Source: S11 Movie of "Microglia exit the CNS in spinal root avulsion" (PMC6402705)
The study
The authors use a laser to injure the spinal sensory root of living, anaesthetised zebrafish larvae at 4 days post fertilization, as a model of obstetrical brachial plexus injury. They film how microglia (resident in the central nervous system) and macrophages (outside it) behave, and test what controls where microglia go.

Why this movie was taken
It tests whether macrophages affect nearby microglia. A root injury was made first; after pu1+ cells had reached it, one macrophage close to a microglia was targeted with a pulsed ablation laser (4 µm cursor). The caption gives Tg(pu1:gfp);Tg(sox10:mrfp); pu1:gfp labels both microglia and macrophages, and sox10:mrfp labels glia and neurons of the nerves. The frames are a single greyscale view, presumably the GFP channel. The two cell types share the label and were told apart by tracing them back to where they started. Yellow triangle: microglia. Red box: area of macrophage ablation. The printed clock is in milliseconds, 0 to 9750; scale not given.

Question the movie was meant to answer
Does a microglia change its position or shape when a nearby macrophage is targeted by the laser, and if so, how and when?

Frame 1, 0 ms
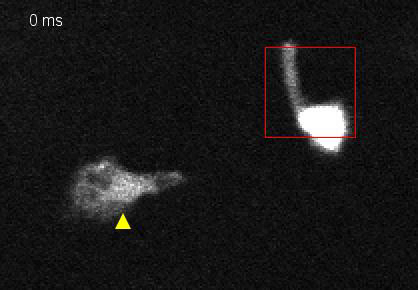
Two myeloid cells share the surroundings of an injured sensory root, where axons cross from the periphery into the spinal cord. Microglia patrol the cord and macrophages the tissue outside it; both sense damage cues such as ATP, crawl by actin remodelling and engulf debris. Both carry pu1:gfp, so their identities rest on tracing them back to their origins, and the root itself is not visible here.

The microglia is polarised: a rounded body tapers into one short, blunt process reaching to the macrophage's side. Dark pockets in its body exclude GFP and are probably phagosomes or vacuoles, which would fit a cell already clearing debris. The macrophage has a compact body, with GFP too saturated to show its interior, and one long, thin process directed away from the microglia. A clear gap separates the cells, so any influence between them would have to travel by diffusible signals or through unlabelled tissue, unless processes too fine to see touch.

Both cells look intact, making this the baseline. The laser will test whether the microglia's position or shape depends on its neighbour. A response could reflect loss of a macrophage signal, but also attraction to fresh damage, so its timing and direction will matter.

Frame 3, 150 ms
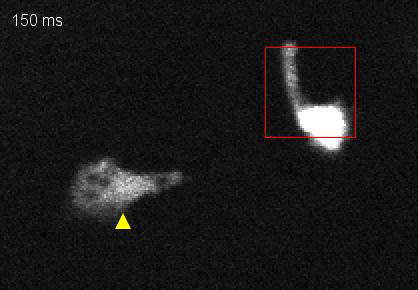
Neither cell visibly responds in these 150 ms. The macrophage keeps its saturated body and long process, so its membrane is still holding in cytosolic GFP and nothing yet shows that the laser has damaged it. The microglia holds its position, its blunt process and its GFP-poor pockets; the slight differences in grain and edge are no larger than imaging noise.

This stillness is expected even in active cells. In other systems, myeloid cells extend processes and crawl by actin assembly at roughly micrometres per minute, which would amount to only nanometres to tens of nanometres here, too little to see. The pair therefore gives a stable reference, but it cannot tell whether the microglia is resting or slowly advancing. It also sets a test for what follows: a large displacement within a few frames would be too fast for ordinary crawling, and would point instead to released tension, rapid contraction or direct physical disturbance by the laser.

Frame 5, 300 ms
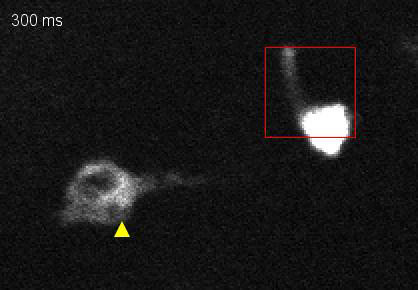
The microglia now has a rounder body and a thinner, fainter process that still points at the macrophage and reaches slightly further. The broad, GFP-filled wedge at the process base is gone, and the body bulges on the side away from the macrophage. One larger dark compartment, ringed by GFP, replaces the scattered pockets; it is probably a phagosome or vacuole.

If cytoplasm really drained from the process base into the body within 150 ms, that would be too fast for actin-driven crawling and would suggest recoil or a mechanical jolt. But the macrophage changes too: its process dims, most near the body, and its body shifts slightly away, while faint signal appears near the field's edge. A change in focal plane could explain much of this.

The macrophage body remains saturated, so gross leakage is not evident and ablation cannot be inferred. Whether the microglia is responding depends on whether its new shape persists.

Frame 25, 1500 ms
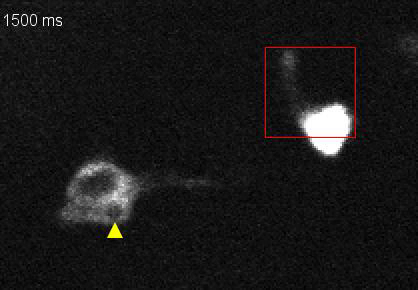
The microglia keeps the shape it took by 300 ms, so that change was not a brief jolt followed by recovery. Its body stays in place, without net movement toward or away from the macrophage, and from 600 ms each frame matches the last as closely as noise allows. Its process settles into a thin, straight strand still aimed at the macrophage; the faint tip's apparent reach varies too much to show growth or retraction. The large GFP-poor compartment becomes more sharply outlined by 450 ms and then holds, with a smaller one clearer beneath it. These are probably phagosomes or vacuoles coming into better focus, since building new ones would normally take far longer.

The macrophage's process changes in two steps. Beside the body it is already dim by 450 ms and then holds, which fits a slight, sustained focal shift that would also sharpen the microglial interior. Its far end keeps dimming, to roughly 60% of its 450 ms signal, while the stretch between barely changes; the tip could be withdrawing, bleaching or tilting out of focus. The body stays saturated and in place, without collapse or rupture, so neither successful ablation nor a microglial response to it is yet evident.

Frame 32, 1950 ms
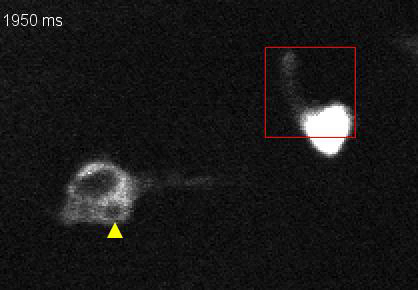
The pair stays in a near-steady state over these 450 ms, with no microglial response to report. The microglia keeps its body in place, its strand-like process aimed at the macrophage, and both GFP-poor compartments; small changes in their outlines and in the faint tip are no larger than frame-to-frame flicker. Unfused GFP normally enters the nucleus as well as the cytosol, so these dark spaces still fit phagosomes or vacuoles best.

The macrophage's process is steady along most of its length and can still be followed to the body. Only its far end dims further, by about a third, so the tip could still be withdrawing or slipping out of focus. The steadiness of the rest argues against GFP leaking from the whole cell. With its saturated body also unchanged in outline, the macrophage shows no sign of rupture. The microglia's early change in shape therefore still cannot be tied to the loss of its neighbour.

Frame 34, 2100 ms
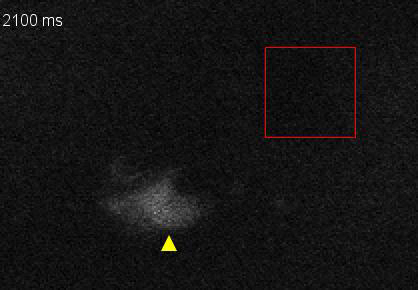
The macrophage abruptly loses all visible GFP, body and process together, within one frame step; this is the first change that fits laser ablation. A dark mark in the faint background now lies across much of the target area, as bleaching by the pulse would leave, and a weak haze appears beyond it. The haze could be GFP released by membrane rupture, but laser-induced glow or a new depth of tissue would look similar. The unidentified signal at the field's edge also vanishes, so the tissue or focus moved in the same step and absence alone does not prove death.

The microglia's body shifts by about two-thirds of its own width toward the macrophage's former side. It becomes dim and irregular, without clear GFP-poor compartments or its straight process; a faint curved extension lies on its trailing side. In zebrafish spinal cord, activated microglia average 2.7 µm/min [PMC4553390], and even severed microglial processes in larval brain recoil at about 52 µm/min [PMC11487088], or some 0.1 µm in 150 ms. A tissue or focus jump, or a recording gap the clock does not count, is therefore more likely than crawling or released tension.

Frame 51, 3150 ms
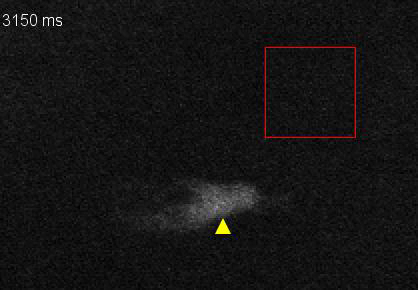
The microglia does not spring back but keeps advancing toward the macrophage's former side while changing shape. Its front extends first, mostly by 2550 ms, then slows; its GFP-filled bulk follows and brightens behind the front, leaving a thinning tail, while its upper projection disappears. This order, front then body then rear, resembles crawling by front protrusion and rear contraction, and weakens my earlier idea of a single jump.

The dark mark left at the target serves as a rough landmark. It slides the opposite way, toward the microglia, over these frames, so sideways drift of that tissue does not carry the cell forward; a layer at another depth could still move differently, and refocusing may add to the change in shape.

The printed timing fits poorly: moving about half a body length in a second far exceeds the 2.7 µm/min of activated microglia in zebrafish cord [PMC4553390], so the clock may not reflect real elapsed time.

The macrophage stays absent, which supports lasting loss. The microglia moves sideways rather than straight into the target area, so its path could reflect lost macrophage inhibition, attraction to debris signals or guidance by unlabelled tissue.

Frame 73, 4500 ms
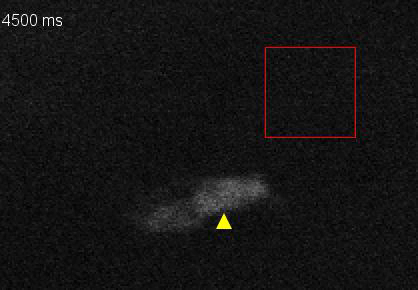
The microglia slows its advance and reorganises its body. Its front creeps a little further and tilts toward the macrophage's former position, mostly by about 4050 ms, then stalls short of the target area. The shoulder on its upper rear side is smoothed into the body, leaving a slimmer, elongated cell aligned with its direction of travel.

Behind the body, GFP gathers into a rounded rear lobe, separated by a dimmer waist that is clearest at 4500 ms. This modifies my earlier picture of a thinning tail: the rear is not simply being drawn in. The lobe could be cytoplasm or a bulky organelle held behind a constriction, as when cells squeeze through tight tissue, but a focal shift or a second, overlapping pu1+ cell would look similar.

The macrophage does not reappear. The microglia's lasting reorientation fits a response to its loss or to laser damage, but this single cell cannot separate the two.

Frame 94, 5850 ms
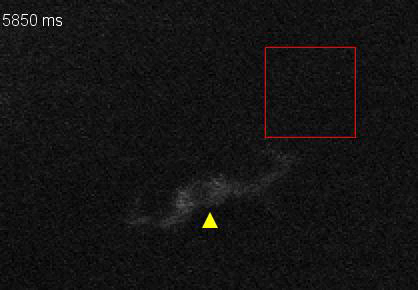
The microglia now reaches the macrophage's former position, but its body does not follow. After little change to 4800 ms, its front surges toward the site at 4950 ms, carrying a bright, GFP-filled bulb. By 5100 ms the bulb lies just outside the target area but overlaps the lower margin of the place the macrophage's body had filled, which extended beyond that area. The stall in my last note was therefore only a pause. From 5400 ms the bulb pulls clear of this place and fades, and the extension narrows to a faint, curved strand whose tip falls back, while most remaining signal lies in the body around a GFP-poor pocket, probably a vacuole or phagosome.

This sequence resembles a microglia probing with a cytoplasm-filled process, then partly withdrawing the cytoplasm. However, the whole cell loses more than half its signal, so movement out of focus or bleaching could explain part of the thinning. A continuous body and strand make a second cell less likely. The direction fits attraction to laser damage or macrophage debris, or release from macrophage inhibition; no remains are visible, and overlap in this view does not prove contact.

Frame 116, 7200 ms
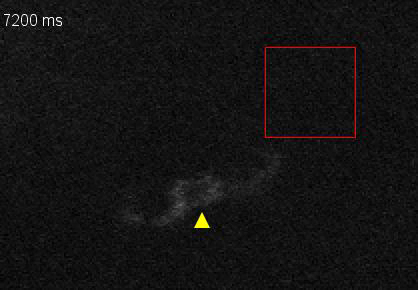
The microglia stops advancing and holds a stretched, two-ended shape, with one process still reaching toward the macrophage's former position and a thin, hooked one trailing behind. The front tip falls back a little by 6000 ms, then mostly holds just short of the target area while its strand fades. From about 6300 ms the body, front tip and trailing hook all slip slightly backward by nearly equal amounts, about 4% of the cell's length. Retraction would draw the two ends together, so this shared shift is more probably tissue drift.

The body's GFP forms a rim around a pocket that broadens somewhat. This is probably a vacuole or phagosome, or perhaps cytoplasm wrapped around unlabelled tissue; no labelled macrophage remains appear inside it.

The microglia therefore keeps its orientation toward the site without moving its body into it. That resembles probing more than sustained migration, though continued dimming may hide a finer tip. The macrophage remains absent.

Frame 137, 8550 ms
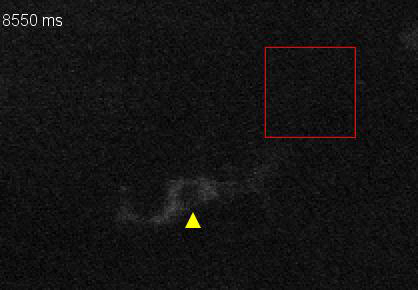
The microglia as a whole slips slightly further from the ablation site without visibly changing its reach or orientation, by a small fraction of its length and gradually from 7200 ms. The leading strand dims until its tip is barely detectable at 8550 ms, while the trailing hook brightens, shows a clearer upturned arm and stays joined to the body by a dim bridge. Cytoplasm may be moving from front to rear as probing ends, but a tilt of the cell through the focal plane would look similar, and a true retraction of the tip is not certain.

GFP continues to surround the pocket on all sides, although its lower rim looks faint in single frames. This keeps a vacuole or phagosome more likely than a cell bent around unlabelled tissue.

A faint signal enters at the field's edge beyond the target area, detectable from about 7650 ms, and spreads inward in the same direction as the microglia's slip. Both fit one slow drift of the tissue. The signal returns close to where one lay before the macrophage vanished, so it is probably the same unidentified structure rather than a cell arriving, and the macrophage remains absent from its original place.

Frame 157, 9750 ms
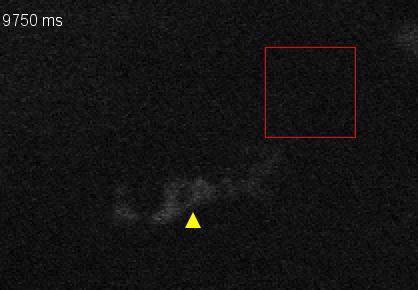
The microglia settles without a further advance, keeping its stretched shape and its front process aimed at the macrophage's former position. The slow backward slip has almost stopped. The front process still reaches close to the target area and its tip is about as visible at 9750 ms as before, so its weakening in my last note was probably changing focus or low signal rather than retraction. The pocket stays enclosed by GFP on all sides, which again fits a vacuole or phagosome, and a dim but detectable bridge still joins the trailing hook to the body, so this remains one cell.

The signal at the field's edge brightens to about its level before the ablation step, near its former place. Tissue around the site has therefore probably drifted back toward its earlier view, and the macrophage is still absent, which strengthens the case that it was lost rather than carried out of focus. Overall, the microglia shifts and extends toward the site only after its neighbour disappears, and holds that orientation. This supports a response, but one cell cannot separate lost macrophage influence from attraction to laser damage.

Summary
Microglia in the spinal cord and macrophages outside it both sense damage, crawl by actin remodelling and engulf debris. After root injury, this pu1+ pair sits close together without visible contact. From 0 to 1950 ms the microglia keeps its body in place. By 300 ms it becomes rounder, with a thinner process and a large GFP-poor compartment, but a focal shift could explain this; from 600 ms it is unchanged to within noise.

At 2100 ms the macrophage loses all visible GFP and does not reappear. A dark, probably bleached mark over the target and a faint haze beyond it fit ablation. In the same step the microglia shifts toward the macrophage's former side, but an edge signal also vanishes, so tissue or focus moved too. The microglia advances and elongates to 3150 ms while the dark mark slides the opposite way, then it slows and tilts toward the site by about 4050 ms. At 4950–5100 ms it extends a GFP-filled process to the margin of the macrophage's former place; this withdraws slightly and thins to a strand by 5850 ms. The whole cell then slips back by about a tenth of its length, probably through tissue drift, with its process still aimed at the site at 9750 ms. Such speeds far exceed the 2.7 µm/min of activated microglia in zebrafish cord [PMC4553390], so the clock probably does not show real elapsed time.

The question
Partly answered. The microglia changes both position and shape once the macrophage disappears. Its body holds its place through 1950 ms, shifts at 2100 ms, and lies displaced and elongated at 3150 ms. Its process reaches the edge of the macrophage's former place at 5100–5400 ms, and at 9750 ms the cell remains stretched and displaced. The timing and direction support a response to the ablation. The advance from 2100 to 3150 ms runs against the drift of the dark mark, so sideways tissue drift there does not explain it; the single jump at 2100 ms may still be displacement, refocusing or a gap in recording.

The cause stays open: the microglia could be released from macrophage influence or attracted to laser damage or debris. This is one cell, with no off-target laser control, only a faint moving landmark and an uncertain clock.

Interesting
1. The microglia's front touches the margin of the macrophage's former place, in projection, and falls back while its body stays behind. This could mean a barrier such as the cord boundary, or a probing process that needs no body migration. Confidence is low, since the tissue drifts and dimming may hide a finer tip. Imaging in depth with the sox10 channel and a boundary marker would test it.

2. The microglia carries a large GFP-poor compartment before ablation, and an enclosed pocket is visible from about 5850 ms to the end. It may be a phagosome or vacuole from earlier root debris; whether it is the same one is unknown. Confidence is moderate that each is a compartment, low that they are one. Lysosomal, phagosomal and nuclear markers with labelled axon debris would test it.

3. Faint signal at the field's edge brightens at 300 ms, vanishes with the macrophage at 2100 ms, and returns from about 7650 ms to nearly its old brightness and place. It may be a stationary pu1+ cell that left and re-entered view as the tissue moved. If so, the macrophage's continued absence strengthens the case for its loss. Confidence is moderate; wider, deeper stacks with a macrophage-specific label would test it.

